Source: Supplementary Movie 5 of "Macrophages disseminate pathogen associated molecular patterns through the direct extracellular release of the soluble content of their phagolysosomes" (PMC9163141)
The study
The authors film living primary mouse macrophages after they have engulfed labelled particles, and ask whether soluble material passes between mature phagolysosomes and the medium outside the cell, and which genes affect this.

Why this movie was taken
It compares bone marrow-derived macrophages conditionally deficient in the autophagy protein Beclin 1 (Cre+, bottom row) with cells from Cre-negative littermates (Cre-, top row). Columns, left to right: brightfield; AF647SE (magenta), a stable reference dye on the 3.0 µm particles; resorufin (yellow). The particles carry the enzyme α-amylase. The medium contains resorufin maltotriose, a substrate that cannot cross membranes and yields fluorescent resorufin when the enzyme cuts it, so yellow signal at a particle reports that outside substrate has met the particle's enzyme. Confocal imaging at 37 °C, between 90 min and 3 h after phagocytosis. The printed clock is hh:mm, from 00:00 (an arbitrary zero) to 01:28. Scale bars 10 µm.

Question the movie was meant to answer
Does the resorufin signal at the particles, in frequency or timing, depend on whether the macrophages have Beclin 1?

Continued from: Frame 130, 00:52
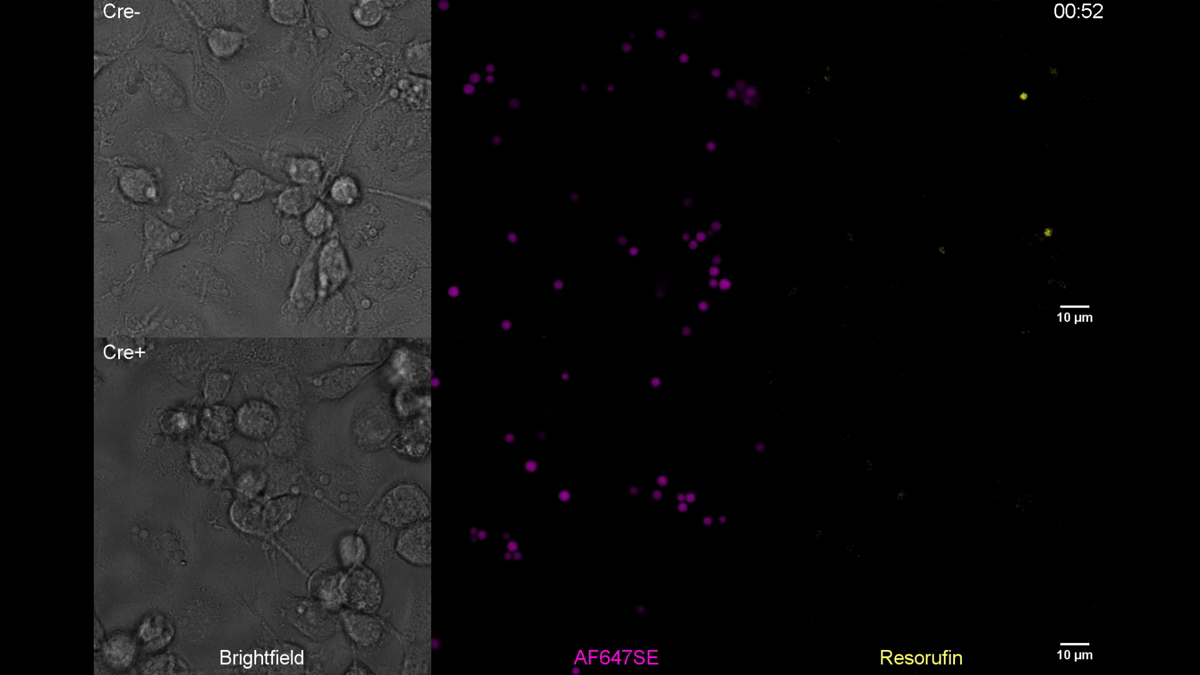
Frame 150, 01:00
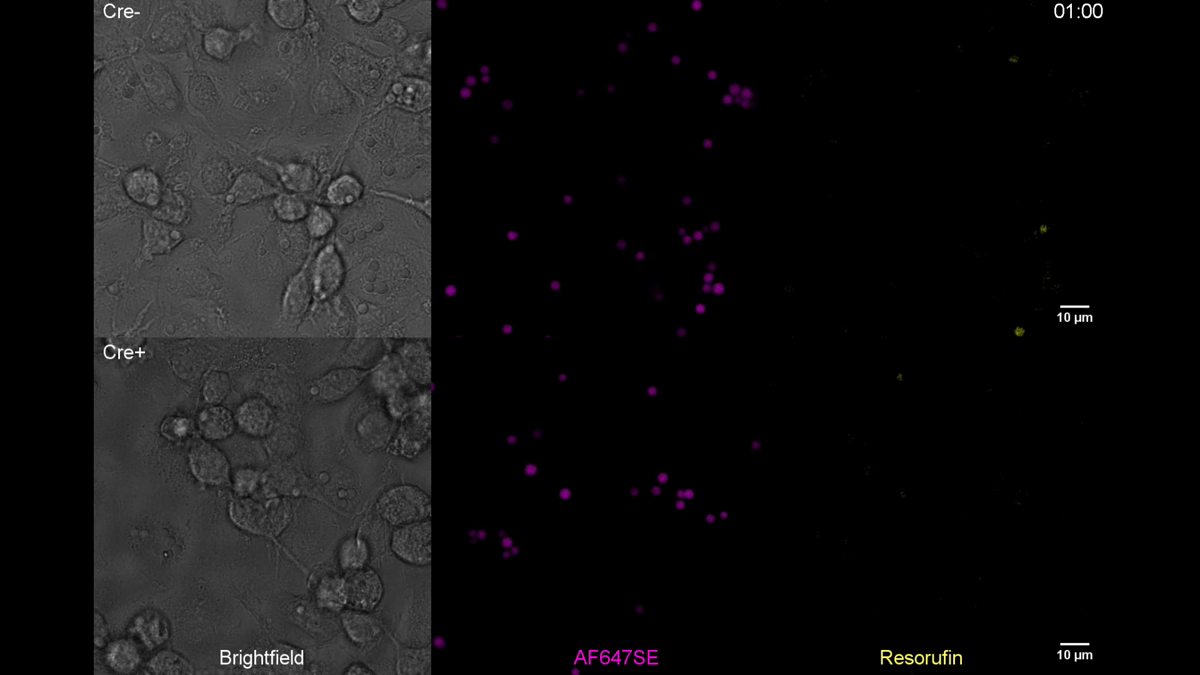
A Beclin 1-deficient macrophage has probably let outside substrate reach a particle again. By 01:00 resorufin appears at one moderately labelled particle, in or beside the small round cell above the chain of rounded cells. Its AF647SE is steady and much brighter particles nearby stay dark, so crosstalk and refocusing are unlikely. A pH rise revealing older product remains possible.

Beclin 1-competent cells keep changing particle by particle. The two particles without detectable AF647SE go dark by 00:56, one of them while still sharp in brightfield, so loss of product or re-acidification is likelier than defocus. Faint resorufin arises at three labelled particles over separate thin regions. Only the one near the upper spread cell clearly lasts to 01:00. The short-row particle fades gradually, as leakage or re-acidification could produce, and a weakly labelled particle below the elongated cells lights up only at 01:00, its AF647SE little changed.

Contact therefore still occurs without Beclin 1, if deletion succeeded in that cell. Competent cells show more events, but one field each cannot establish a difference in frequency.

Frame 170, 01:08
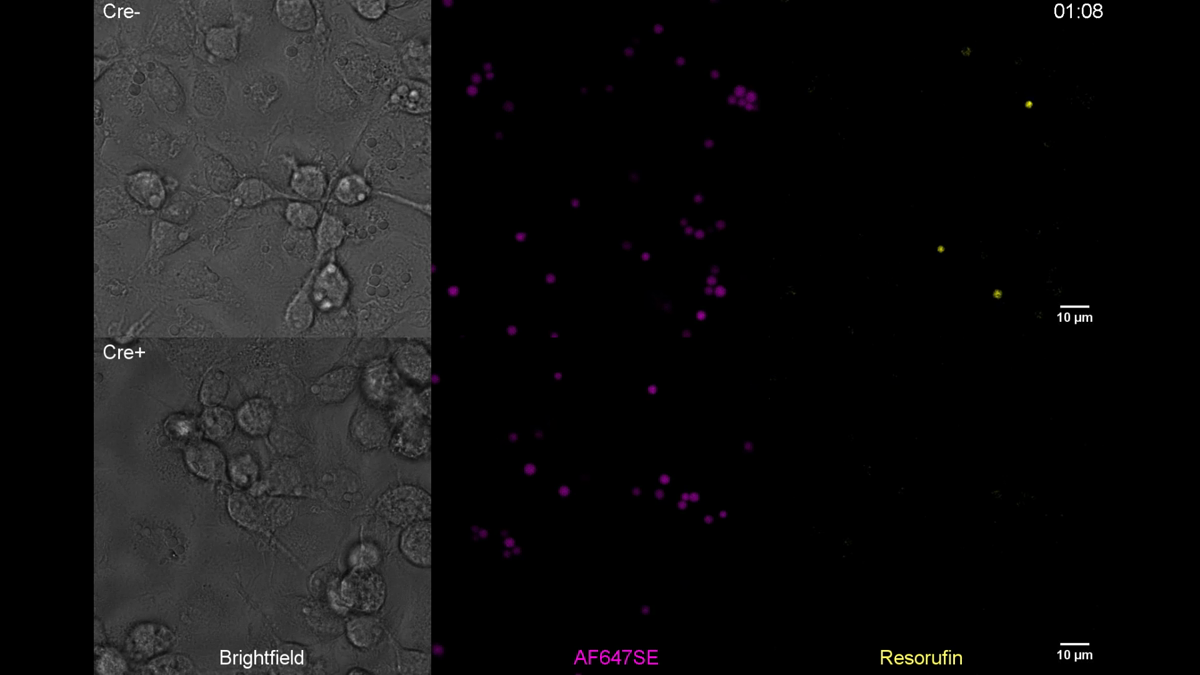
Phagolysosome contents keep changing one compartment at a time in both genotypes. In the Beclin 1-deficient field, the particle above the chain of rounded cells is already dimmer at 01:04 and near background by 01:08, while its AF647SE holds, so leakage or re-acidification explains the loss better than defocus. The short-row particle and the one below the elongated cells in the competent field are dark by 01:04, and the particle near the upper spread cell fades over the full interval.

Beclin 1-competent macrophages then signal again at sites used before. The site by the elongated cells, lit at 00:24 and 00:40, is faint at 01:04 and bright by 01:08. The refractile bodies beside it are engulfed particles slightly out of focus, which give the blurred AF647SE there. Two compact, bright spots appear only at 01:08 with no detectable AF647SE: the particle over the cell above the group, in its fifth bright phase, and the one left of the elongated cells, last lit at 00:48–00:52. A faint newcomer sits on a labelled particle in the upper thin region.

Most signal in this interval therefore comes from a few recurrently active particles that carry little or no dye. The competent excess reflects repeated activity as well as the number of active compartments.

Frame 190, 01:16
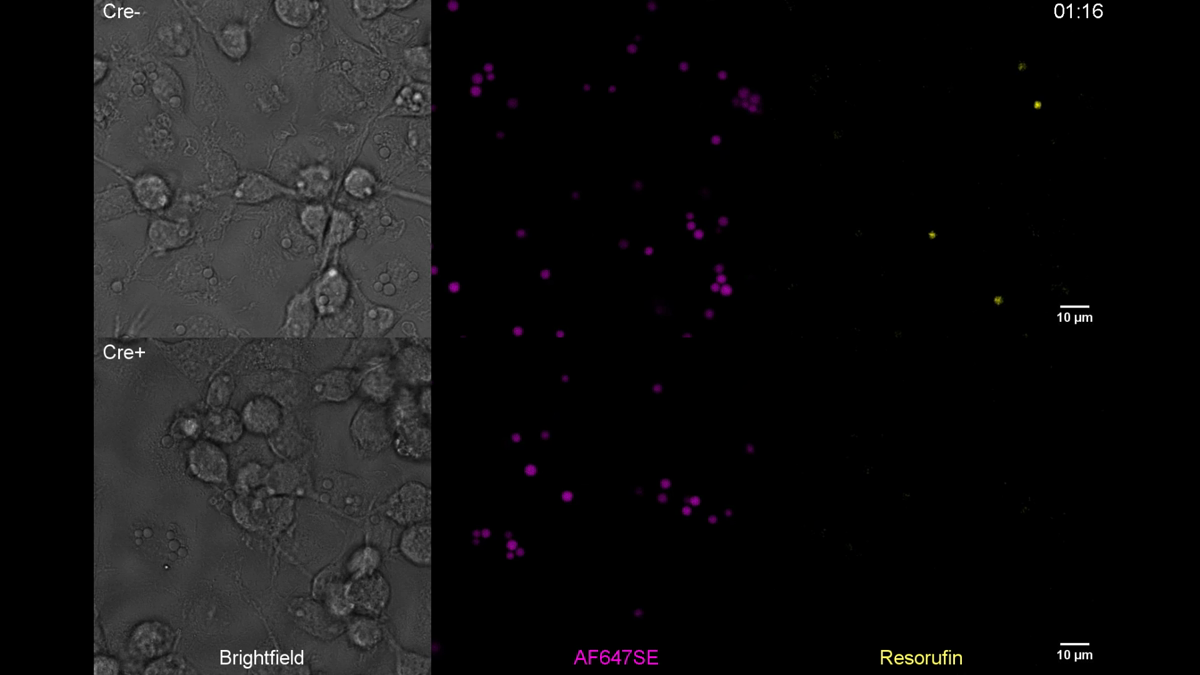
A labelled particle in the Beclin 1-competent macrophages has probably met outside substrate for a second time. Resorufin returns by 01:12 at the AF647SE-labelled particle in the upper thin region that lit at 00:56–01:00 and had faded by 01:08. It persists at 01:16 with AF647SE little changed, favouring new product or a pH rise over refocusing, and it shows that recurrence is not confined to weakly dyed particles. The faint newcomer of 01:08, another labelled particle some 18 µm away, is almost dark by 01:12, so the two compartments change independently.

The two compact spots lacking AF647SE now persist for eight minutes, one drifting about 3 µm and the other about 6 µm in a different direction. Round particles visible in brightfield move with them, so these are particles carried by cells rather than a fixed artefact. Beside the elongated cells, resorufin is lost at 01:12 and back by 01:16 although a round particle remains visible there, so brief acidification or a renewed supply is likelier than focus.

Among Beclin 1-deficient cells, resorufin is only faintly raised at a strongly dyed particle cluster at 01:12, too briefly to count. The imbalance persists, now with one more firmly assigned competent event.

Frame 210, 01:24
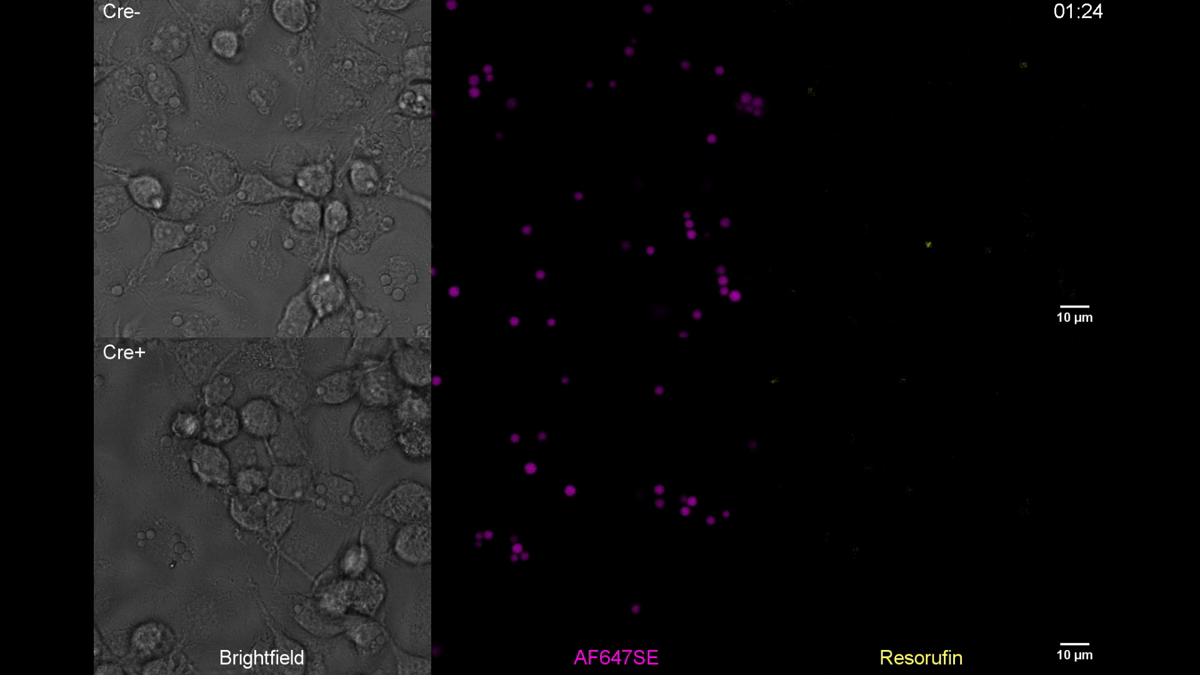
Beclin 1-competent macrophages now lose most of their substrate-derived signal. All four resorufin sites persist at 01:20, then fade by 01:24: the particle over the cell above the group and the one by the elongated cells go dark, the other particle without dye dims as it drifts about 3–4 µm, and the labelled particle in the upper thin region retains less than half its signal. At that particle AF647SE remains, so product leakage or re-acidification probably outpaced new production after more than eight minutes of signal. Particles also remain visible in brightfield at the two sites that went dark, so a simple focal shift is unlikely; loss at separate sites within one step is probably coincidence, though a shared change in detection cannot be excluded.

Among Beclin 1-deficient cells, a strongly labelled particle moves into view at the field's edge and carries faint resorufin at 01:24, a possible contact but seen only once. At this moment the two fields differ little, showing how far any single-time comparison depends on the moment sampled.

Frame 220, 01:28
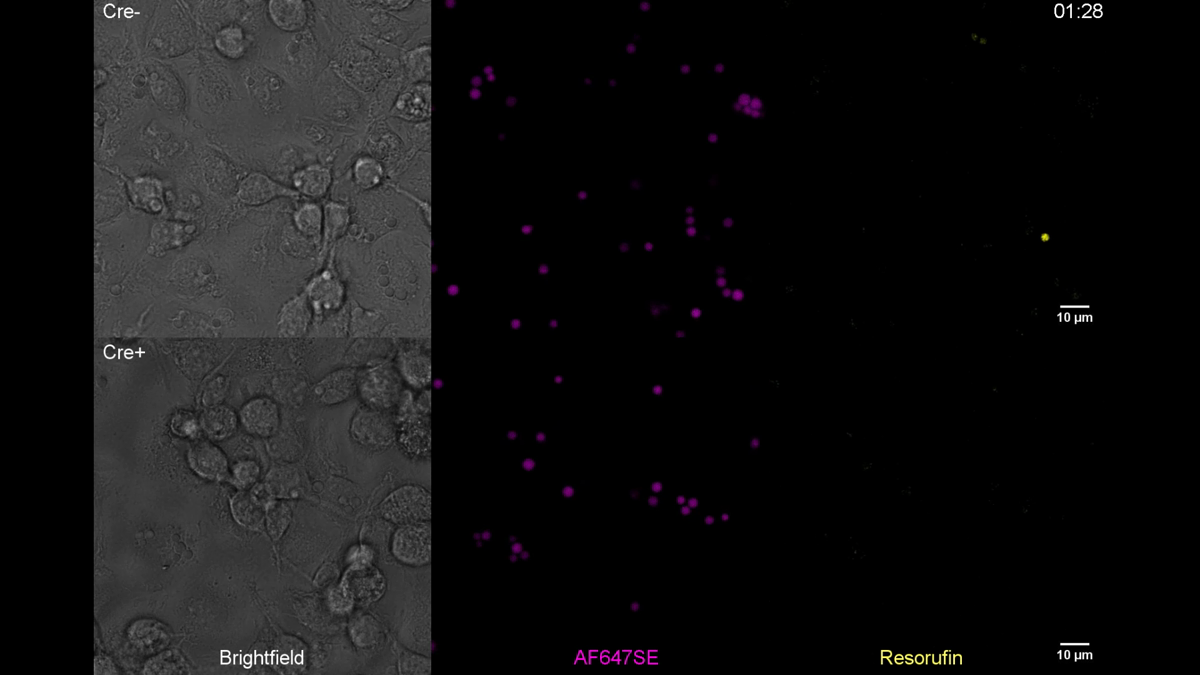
One compartment in the Beclin 1-competent macrophages has probably met outside substrate just as the movie ends. Strong resorufin appears within four minutes at the short-row particle, whose weak AF647SE can be followed through its dark period since 01:04, beside brighter particles that stay dark. This is its fourth bright phase and its brightest. AF647SE falls rather than rises, so new product or a pH rise is likelier than refocusing. Two faint adjacent signals also arise near the upper edge, one on a weakly labelled particle, while the remaining particle lacking the dye is dark and the labelled one in the upper thin region is near background.

In the Beclin 1-deficient field, the edge particle falls near background while still clearly labelled, so its possible contact was brief.

Overall, both genotypes show transient signals at single compartments, but they are much more frequent and reach higher brightness in the competent field. A few recurrent particles contribute much of that excess, though clearly labelled particles that light only once or twice show it too. One field each cannot establish how far the difference is due to Beclin 1, and the few deficient events leave timing open.

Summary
Macrophages digest engulfed particles in phagolysosomes whose membranes normally exclude polar solutes. When resorufin maltotriose reaches a particle's α-amylase, the enzyme starts its conversion to resorufin, which can then leak out or dim in acid.

Beclin 1-competent macrophages show signals at single compartments at nearly every time point. A few particles light repeatedly: a weakly dyed one in a short row (00:00–00:08, 00:20–00:28, 00:44–01:00 and 01:28), a faintly dyed one over the cell above the group (00:00–00:12, 00:24, 00:32–00:36, 00:52 and 01:08–01:20), one site by the elongated cells (00:24, 00:40, 01:04–01:08 and 01:16–01:20), and one without detectable dye left of those cells (00:48–00:52 and 01:08–01:24). Several clearly dyed particles light once or twice, for example at 00:40–00:52 and at 00:56–01:00 then 01:12–01:24.

Beclin 1-deficient macrophages show two well-supported signals, at 00:12–00:16 and 01:00–01:04, and one possible signal at 01:24. All are faint. Most signals last one to five four-minute steps while the particle stays in place and its neighbours stay dark. That fits brief, local contact with outside substrate, perhaps through a transient opening or vesicle delivery, though pH swings could contribute.

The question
For frequency, yes within these two fields. Counted above one brightness threshold over 23 time points, competent cells give about 59 resorufin-positive particle observations and deficient cells four. The competent field holds more labelled particles in focus (about 39 against 23), but this does not explain the gap: restricted to AF647SE-labelled particles, about 3% of observations are positive in competent cells and 0.7% in deficient cells. Competent signals also reach about six times the brightness. This is the direction expected if Beclin 1 promotes exchange.

The size of the effect is uncertain, because four recurrent sites supply over half the competent count and there is one field per genotype. Beclin 1 is not absolutely required if deletion succeeded in the cells active at 00:12 and 01:00. Timing is unresolved: both genotypes signal early and late, and two or three deficient events are too few to compare. Replicate fields and events per engulfed particle are needed.

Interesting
Some compartments signal four or five times while their neighbours stay dark (00:20, 00:44, 01:08, 01:28). Some phagolysosomes may be primed for exchange, or their pH may oscillate. I am fairly sure of the recurrence: particles can be followed in AF647SE or brightfield through most dark periods, least securely among the crowded particles by the elongated cells. Faster volumetric imaging with a pH-sensitive particle dye and an external tracer would separate the causes.

The brightest resorufin often sits where AF647SE is weak or undetectable (00:36, 01:08). Brightfield shows round particles at these sites, so they are probably real particles. One starts with about a tenth of the typical dye signal and has none detectable by 00:52, while its later resorufin phases are brighter than its early ones and other particles keep their dye. Proteolytic loss of dyed protein in an especially active compartment is a possible cause, as are low initial loading or a change in depth. Z-stacks, a second dye in the particle core, protease inhibitors and enzyme-free particles would test it.

Beclin 1-deficient macrophages look rounder and more clustered, whereas many competent cells are thinly spread (00:20, 01:28). Altered adhesion or health could affect contact with the medium independently of autophagy. I am unsure, since focus and local density differ. Spread area, viability and Beclin 1 rescue should be measured across replicates.

